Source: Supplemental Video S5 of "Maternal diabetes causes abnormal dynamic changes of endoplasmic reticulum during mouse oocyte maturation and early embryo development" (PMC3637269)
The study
The authors use live confocal imaging to follow the endoplasmic reticulum (ER) in mouse oocytes and early embryos, comparing control ICR females with females made diabetic by one streptozotocin injection (190 mg/kg; blood glucose above 300 mg/dl).

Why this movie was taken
It is the diabetic half of a pair; Video S4 shows a control zygote. One-cell (pronuclear stage) embryos were collected from mated, hormone-injected diabetic females and imaged live in KSOM/AA medium. Four panels: top left, Hoechst 33342 (blue, DNA); top right, ER-Tracker Green (ER); bottom left, transmitted light (called phase contrast in the paper); bottom right, merge. The panels are not labelled, so this assignment is from their colours and the methods. The red clock, read as h:min:s, runs from 0 to about 12 h 20 min over 38 frames, about 20 min apart if evenly spaced; the paper states 30 min intervals for 13-15 h. No scale bar is visible.

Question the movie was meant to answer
How is the ER distributed in a zygote from a diabetic mother, and does that distribution change over time?

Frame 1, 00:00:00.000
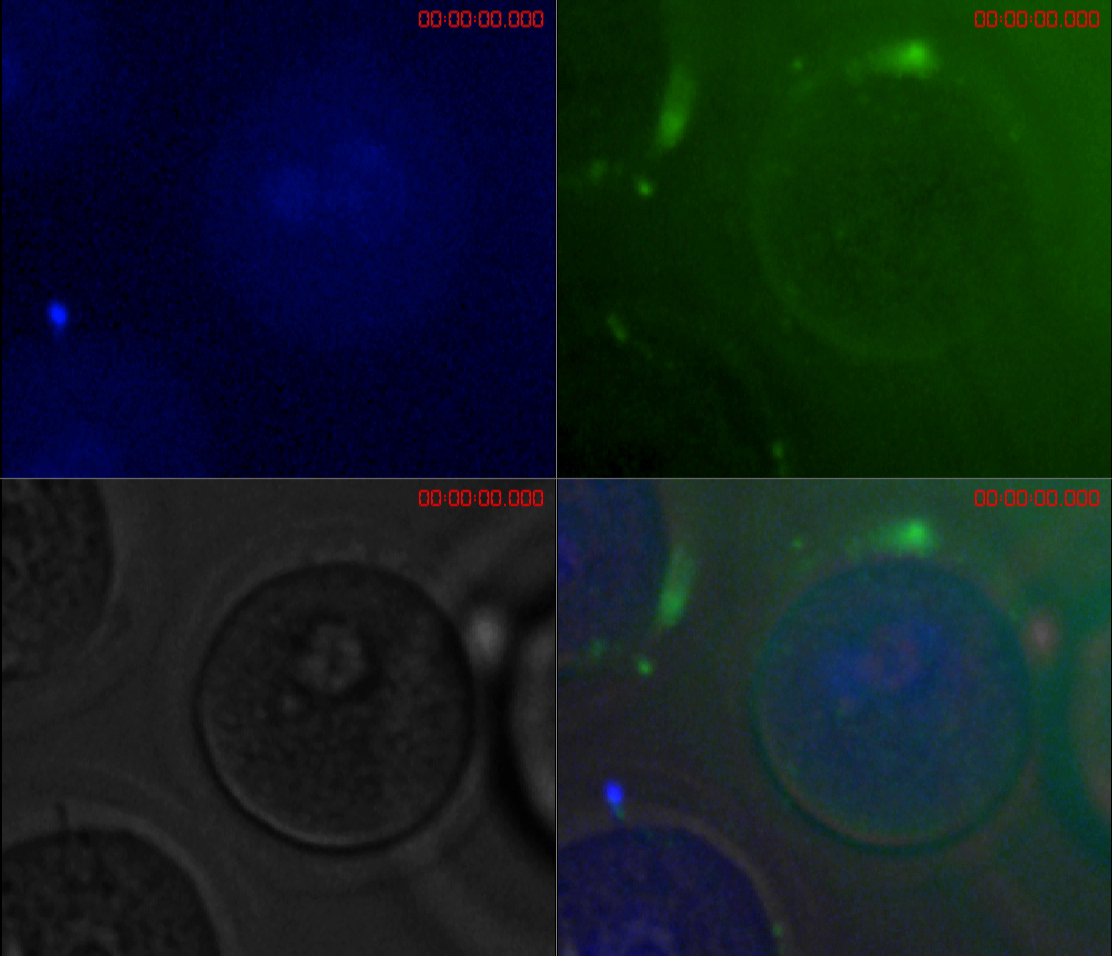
The mouse zygote is a single large cell carrying maternal and paternal genomes in separate pronuclei, which normally replicate their DNA, move together and break down for the first mitosis. Its ER folds proteins, makes lipids and stores calcium. In mouse eggs, cortical ER clusters rich in IP3 receptors support the calcium oscillations of fertilization; those clusters disperse after activation, and in interphase zygotes the ER generally forms a network through the cytoplasm and around the pronuclei. The movie asks whether an embryo from a diabetic mother arranges this network normally and remodels it over time.

The central zygote is uncleaved and in interphase: Hoechst marks two faint, diffuse, adjacent patches, most likely the pronuclei, and transmitted light shows a rounded pronuclear region there, off-centre. The chromatin is therefore decondensed, though replication stage cannot be judged.

ER-Tracker is weak and fairly even in the cytoplasm, with a faint rim at the cortex, a few small puncta, and no clear perinuclear accumulation. High background from the medium limits this reading, so poor dye uptake could mimic sparse ER. The brightest ER-Tracker patches lie outside the cytoplasm, probably in polar-body material or debris, as does the compact Hoechst spot near a neighbouring embryo. One frame without its control cannot establish a diabetic effect.

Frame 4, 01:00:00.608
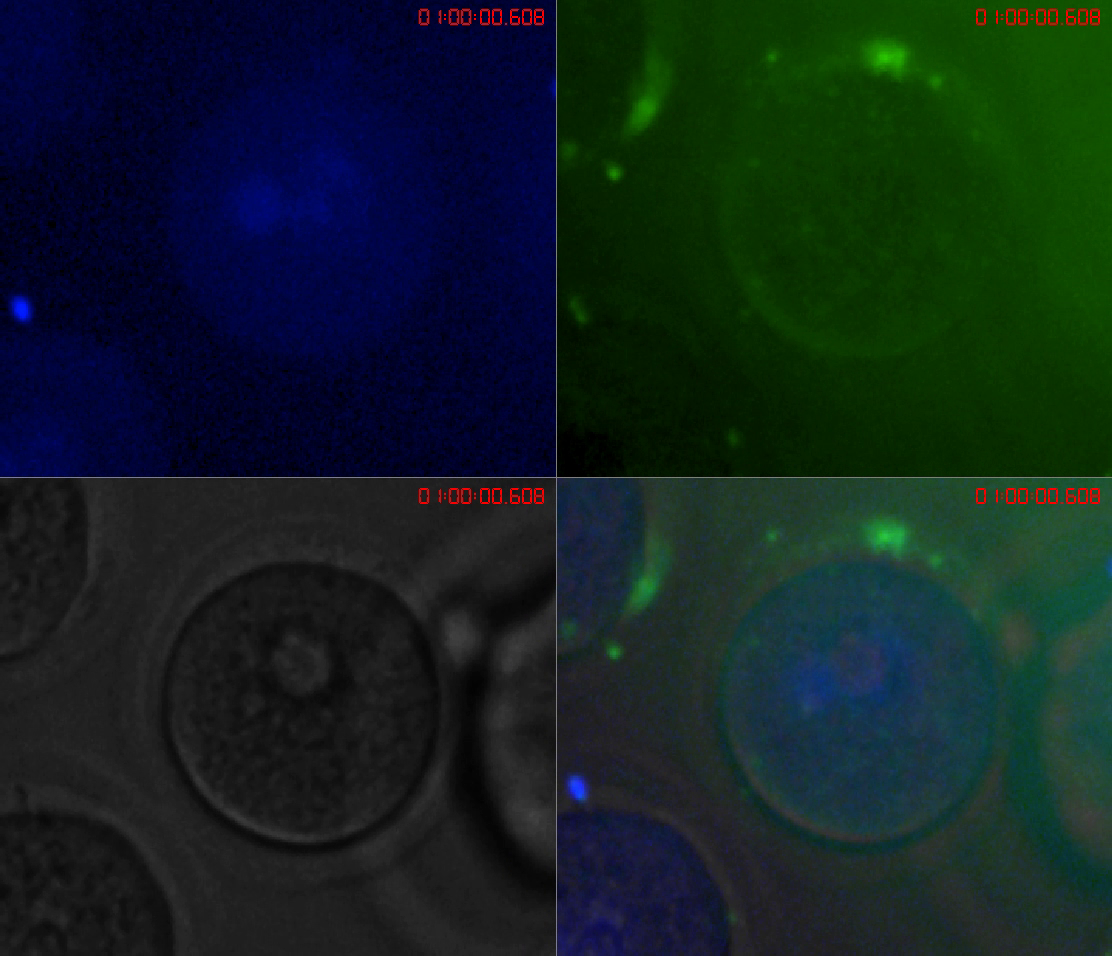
The zygote stays in interphase through this hour: both pronuclear regions persist side by side, with no condensed chromosomes, spindle or cleavage. The Hoechst patches remain diffuse, and one looks slightly more compact, but this is too small a change to call condensation and could reflect dye loading or a shift in focal plane. An hour without pronuclear breakdown is normal within the long first cell cycle, so it does not indicate arrest.

The ER is also not visibly remodelled. ER-Tracker still shows a weak, nearly uniform cytoplasm, a faint cortical rim and sparse puncta, without a bright perinuclear shell or large clusters. The extracellular label has become more compact, most likely as that material moved or changed focus.

One refinement: the rounded body in transmitted light is Hoechst-poor relative to its flanks, so it is not a whole pronucleus. It spans about a fifth of the zygote's diameter, roughly 15 µm in an egg of about 80 µm. That is large for a nucleolus precursor body, since total volumes near 620 µm³ in other mouse zygotes with one per pronucleus imply about 8 µm each [PMC6101414]. A vacuole, or a polar body lying above or below the zygote, would fit the size better.

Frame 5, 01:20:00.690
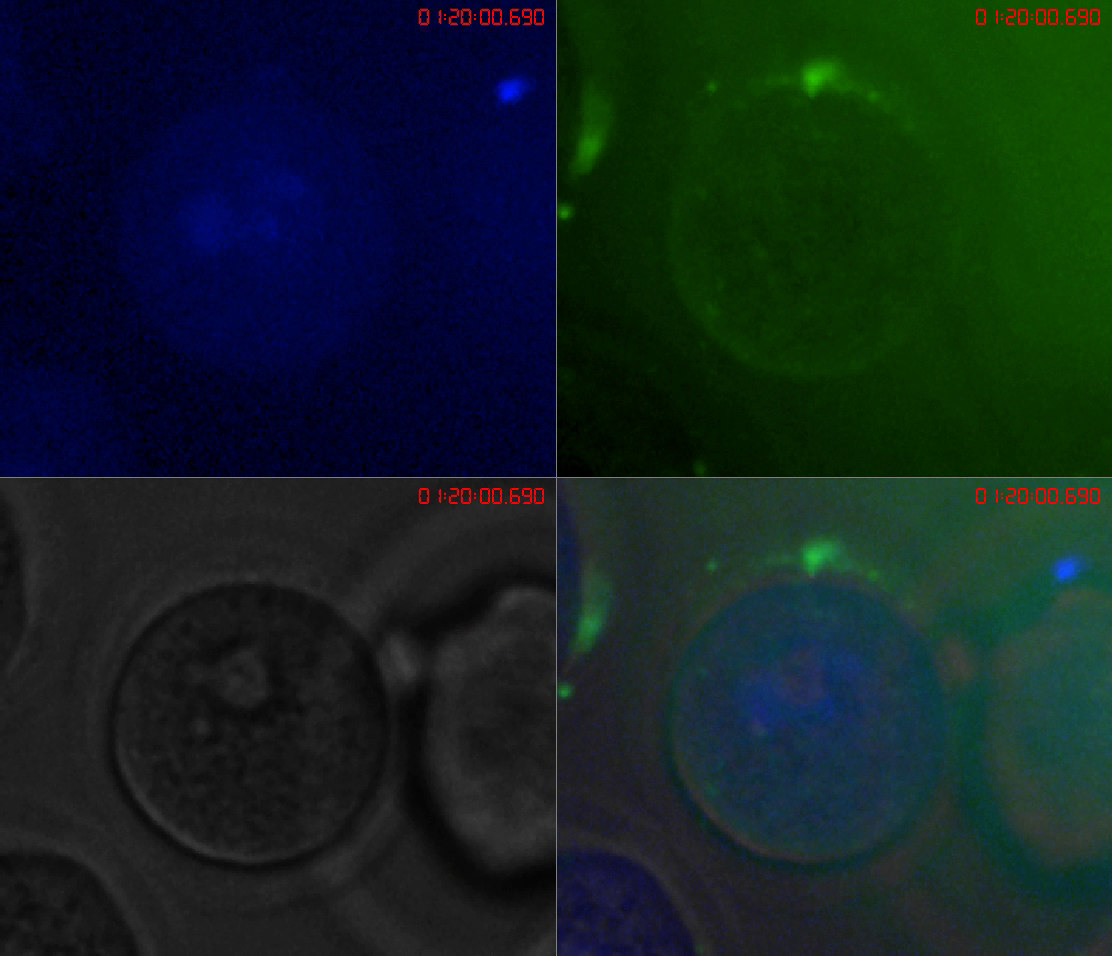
The zygote remains in interphase and its ER shows no reorganization over these 20 minutes. ER-Tracker keeps its weak, nearly uniform cytoplasmic distribution, thin cortical rim and few peripheral puncta, so the network is neither gathering around the pronuclei nor forming large clusters at this resolution. That is compatible with a stable interphase network, although the weak dye could hide fine remodelling.

The diffuse Hoechst signal forms about three lobes around the Hoechst-poor round body: one rounded patch on one side and two lobes on the other. The same arrangement was already present at the start, so this is not a new separation of chromatin. It fits one pronucleus beside a second whose Hoechst signal is displaced or masked by the round body; an extra pronucleus cannot be excluded from one optical plane. No chromosomes have condensed.

The embryos have shifted together, so the compact Hoechst spot now beside another neighbour is probably a different piece of extracellular DNA, not one that travelled. The bright ER-Tracker patch still lies outside the zygote's cytoplasm.

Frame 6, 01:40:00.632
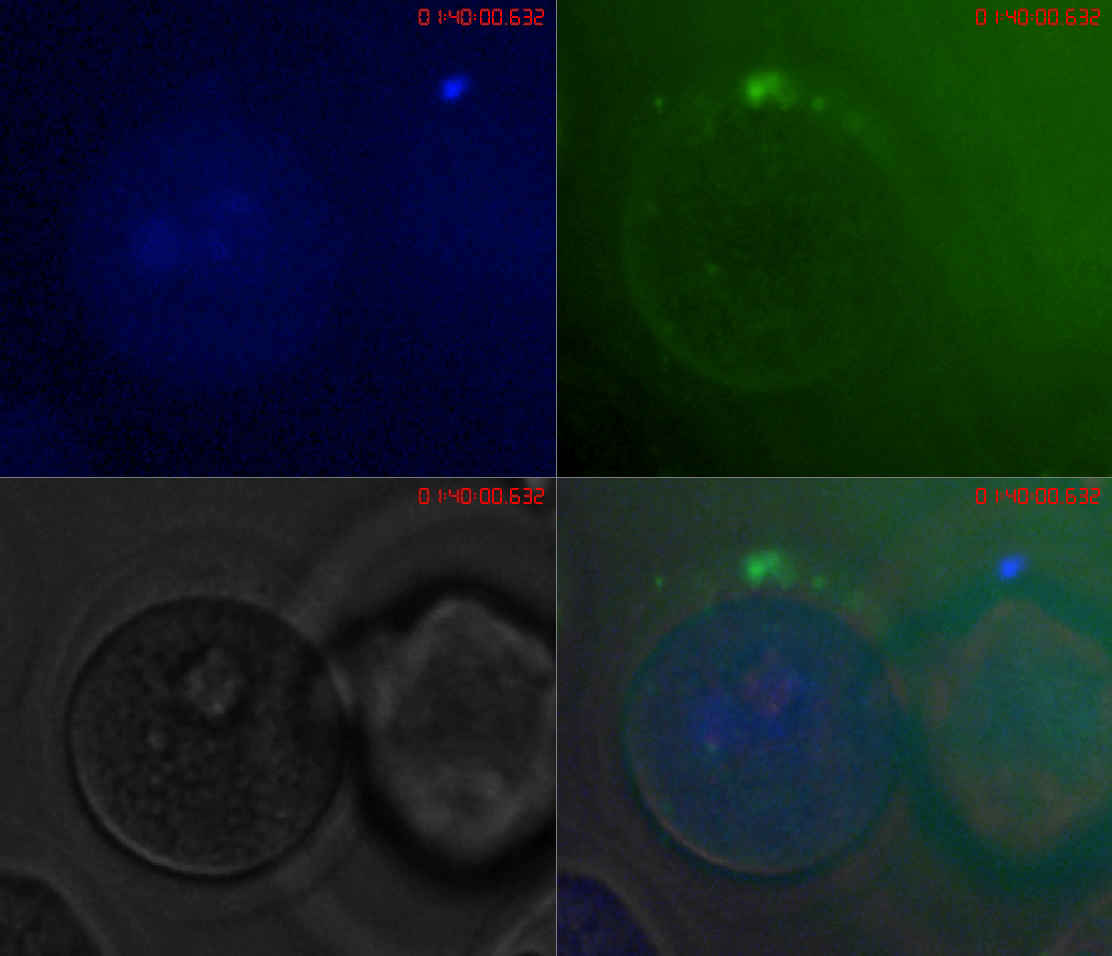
The zygote remains in interphase with decondensed pronuclear chromatin, and its ER is still not reorganizing. Hoechst stays diffuse, without condensed chromosomes. The rounded patch and the two lobes beside it remain distinguishable, still flanking the Hoechst-poor round body in transmitted light. Their persistence through a shift of the whole embryo suggests a real chromatin arrangement, either a second pronucleus with its DNA pushed aside or one partly hidden by the round body; an extra pronucleus remains possible.

ER-Tracker keeps its weak, even cytoplasmic signal and faint rim, with no perinuclear shell. One small punctum persists beside the other pronucleus and lies close to a refractile granule in transmitted light. It is possibly a local membrane cluster, or a lipid-rich vesicle taking up the dye, rather than a new ER aggregate.

The bright ER-Tracker patch moves with the zygote, so it is probably held in its perivitelline space or zona. It shows no matching Hoechst signal in this plane, which favours debris or a fragment over an intact polar body.

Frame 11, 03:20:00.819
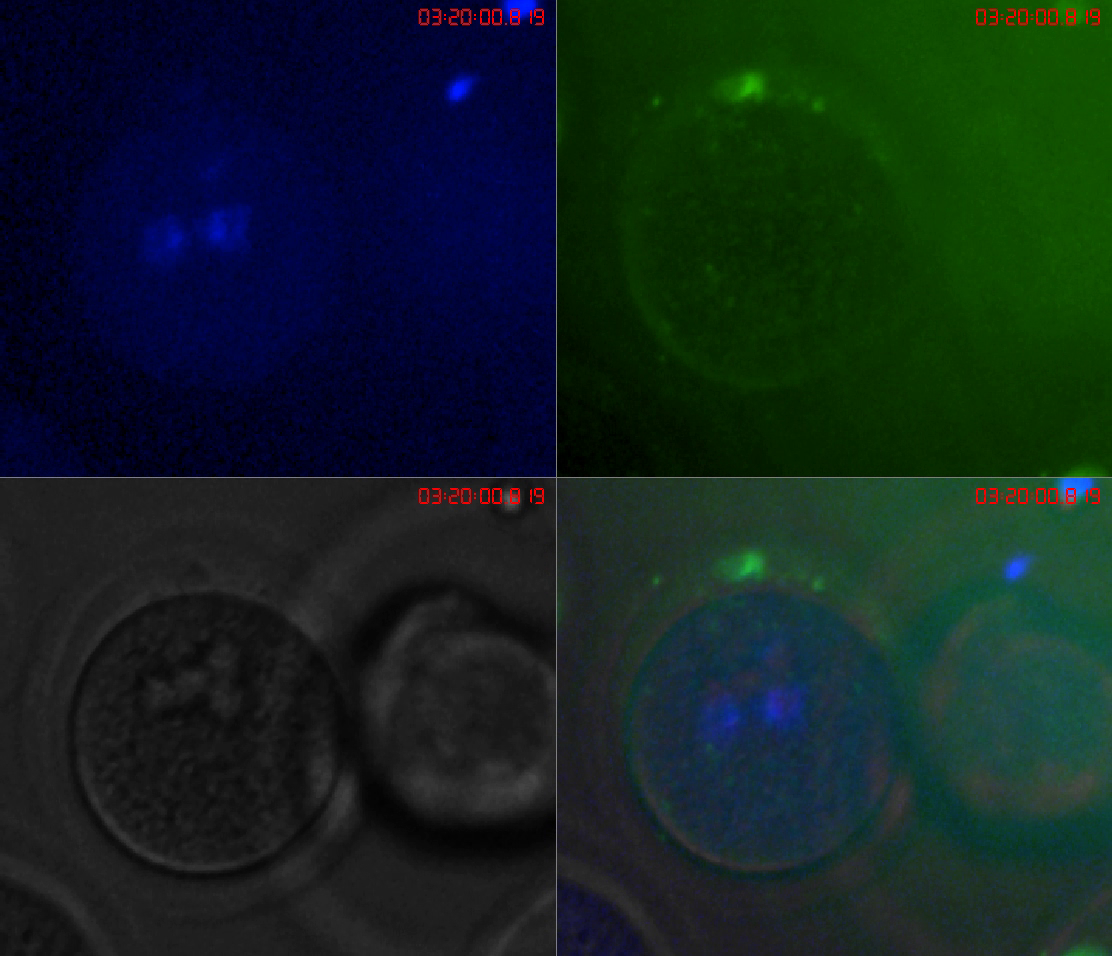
The zygote has entered its first mitosis: after staying interphase-like for most of this interval, its chromatin condensed abruptly within the last 20 minutes. Hoechst now marks two brighter, irregular, streaky masses where a rounded patch and a pair of diffuse lobes lay before, with peak signal about half as high again. Condensed chromosomes imply that the pronuclear envelopes are breaking down or gone. The round body in transmitted light is no guide to this, because its outline had been changing since about 02:00, before condensation.

The two masses are probably parental chromosome sets not yet merged; anaphase would be surprisingly early. In other mouse zygotes, two bipolar spindles first congress the parental chromosomes independently [PMC8563290], but no spindle is labelled here.

A small third Hoechst fragment lies apart. It appeared as a tip beside the second pronucleus around 02:00 and stood clearly apart by 03:00, while the paired lobes went into the second mass. It could be stray chromosomes, an extra pronucleus's DNA, or out-of-focus polar-body DNA.

The ER shows no matching relocation: ER-Tracker remains weak and has become slightly more granular since about 02:40, without enrichment around the chromosomes.

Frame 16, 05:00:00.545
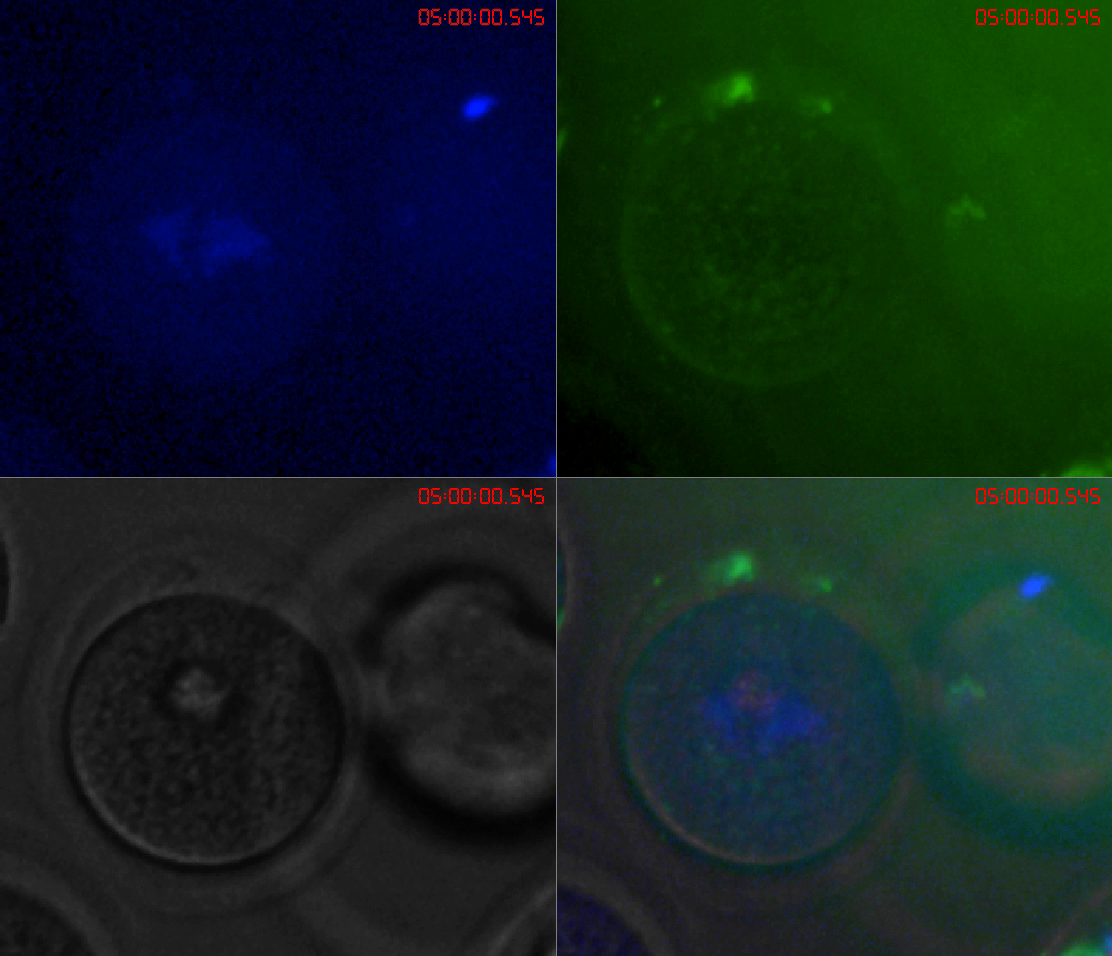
The zygote has gathered its chromosomes into one array and probably just begun anaphase. The two Hoechst masses converged within about 20 to 40 minutes, then formed a compact, plate-like bar that held through 04:40, as expected while a spindle aligns chromosomes and satisfies its checkpoint. In the last 20 minutes that bar gave way to two fainter, broader masses about a fifth of a cell diameter apart, displaced to either side of the former plate and tapering outward. This geometry fits chromatids pulled toward opposite poles, and the roughly 100 minutes since condensation is plausible for a first mitosis. Their unequal size and nearly touching inner edges leave lagging chromosomes, a tilted spindle or loss of alignment possible; no furrow has formed.

The small third fragment shifted toward the array and faded between 03:20 and 04:20, so it probably joined the plate or left focus. The rounded, Hoechst-poor body in transmitted light is still present beside the chromosomes. It has outlasted chromosome condensation, so it is unlikely to be part of a pronucleus; a vacuole or a body lying over the zygote fits better.

ER-Tracker remains weak and granular. It is slightly lower over the chromosomes than in the surrounding cytoplasm, by about a tenth, rather than accumulating around the spindle region; a similar dip lay over the pronuclear region before mitosis.

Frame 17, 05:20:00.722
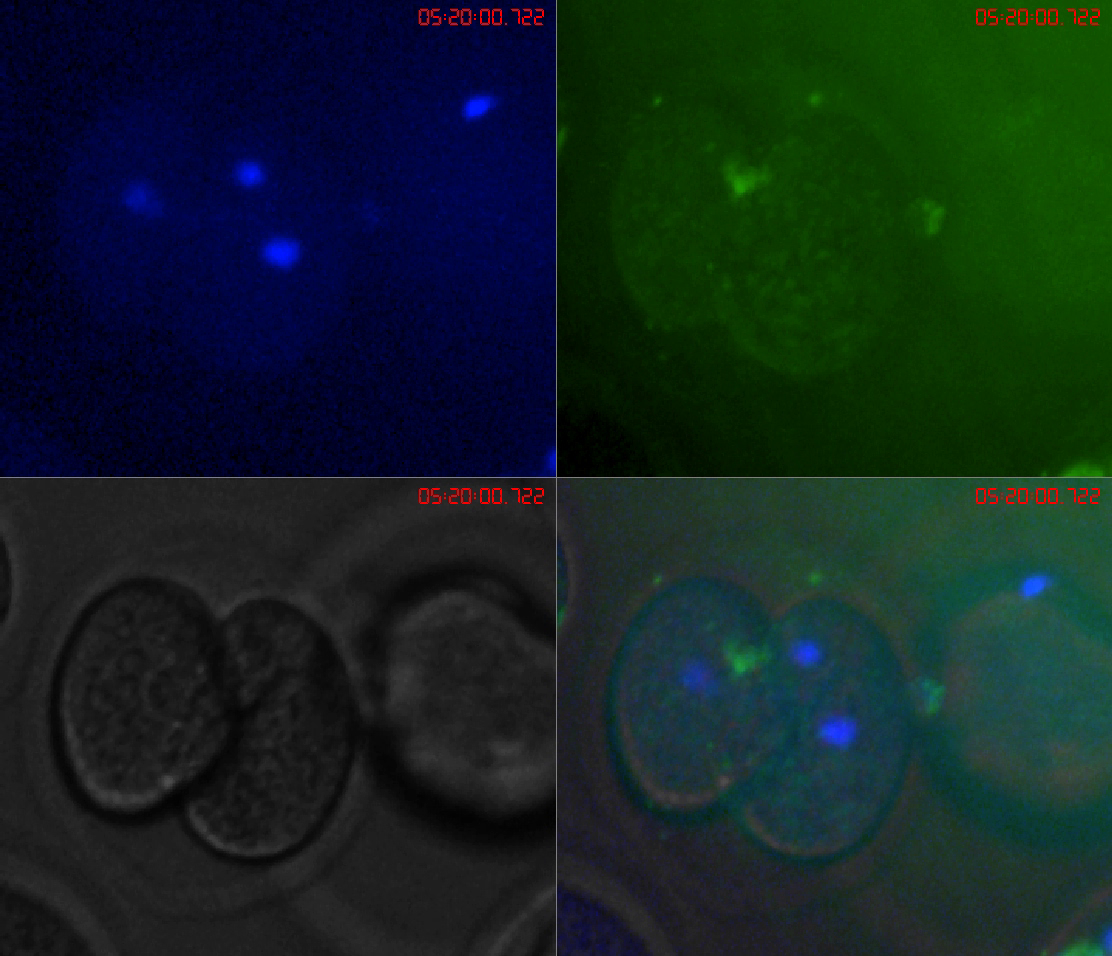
The zygote has cleaved: within 20 minutes its cortex has furrowed deeply and formed two major blastomeres, although one frame cannot show whether abscission is complete. One compact Hoechst mass now lies in each blastomere, on the same axis along which two masses were separating at 05:00 and about two and a half times farther apart, so this was a bipolar anaphase. A third compact mass lies off that axis, over one blastomere beside the cleft and an oblique crease. It is most likely a polar body overlying the cell. The rounded body previously seen over the zygote is no longer in its old place and may be the same object. Tripolar segregation is less likely, because only two masses were diverging 20 minutes earlier.

Cytoplasmic ER-Tracker brightens abruptly in both blastomeres, by about a quarter, while the surrounding medium barely changes, and its texture coarsens. The membrane network may be denser or in better focus after division; one optical plane cannot separate these. The signal stays dispersed, without enrichment around the DNA.

The bright patch formerly outside the zygote now overlaps the region beside the cleft; it was probably displaced as the cells changed shape, so it is not good evidence of new ER aggregation.

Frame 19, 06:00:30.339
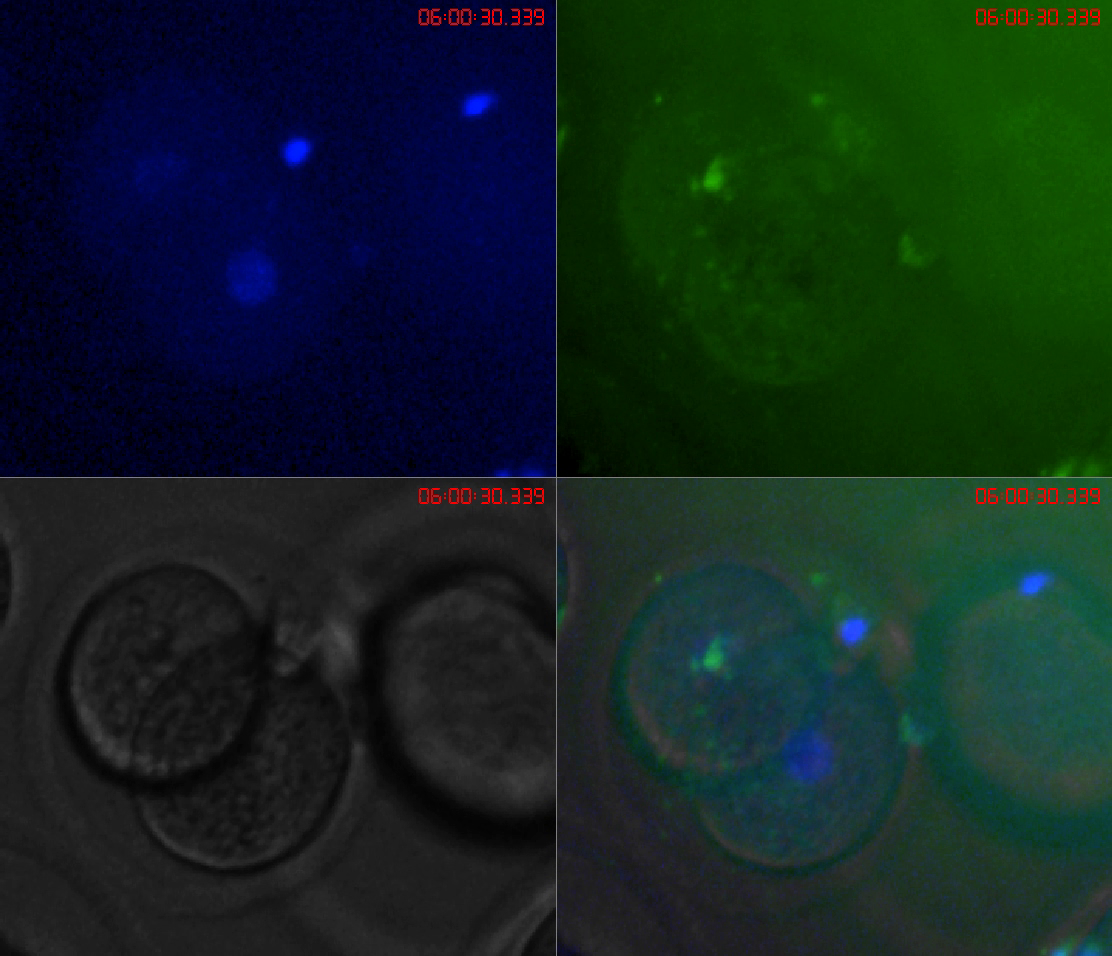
The embryo is now at the two-cell stage and leaving mitosis. In the blastomere lying lower in the overlapping pair, the Hoechst mass has nearly doubled in diameter, rounded and dimmed over 40 minutes. Its summed signal changes little, as expected when chromatin decondenses inside a re-forming nuclear envelope rather than losing dye. Its sister's DNA is also fainter and more diffuse, although that nucleus may be partly out of focus. The blastomeres have rounded up and shifted against each other, fitting relaxation after cytokinesis.

The third Hoechst mass stays compact and bright, and it now lies outside the blastomeres in a small, crumpled body beside the cleft that carries weak ER-Tracker signal. It is therefore most likely a polar body, uncovered as the blastomeres moved apart beneath it.

ER-Tracker keeps the brighter cytoplasmic level it reached at cleavage. It dips over the new nucleus, consistent with ER being excluded from it, but forms no bright shell. Peripheral puncta are somewhat more numerous, possibly small ER clusters or vesicles. The brightest patch now overlies the sister's nucleus, but its extracellular history argues against perinuclear ER.

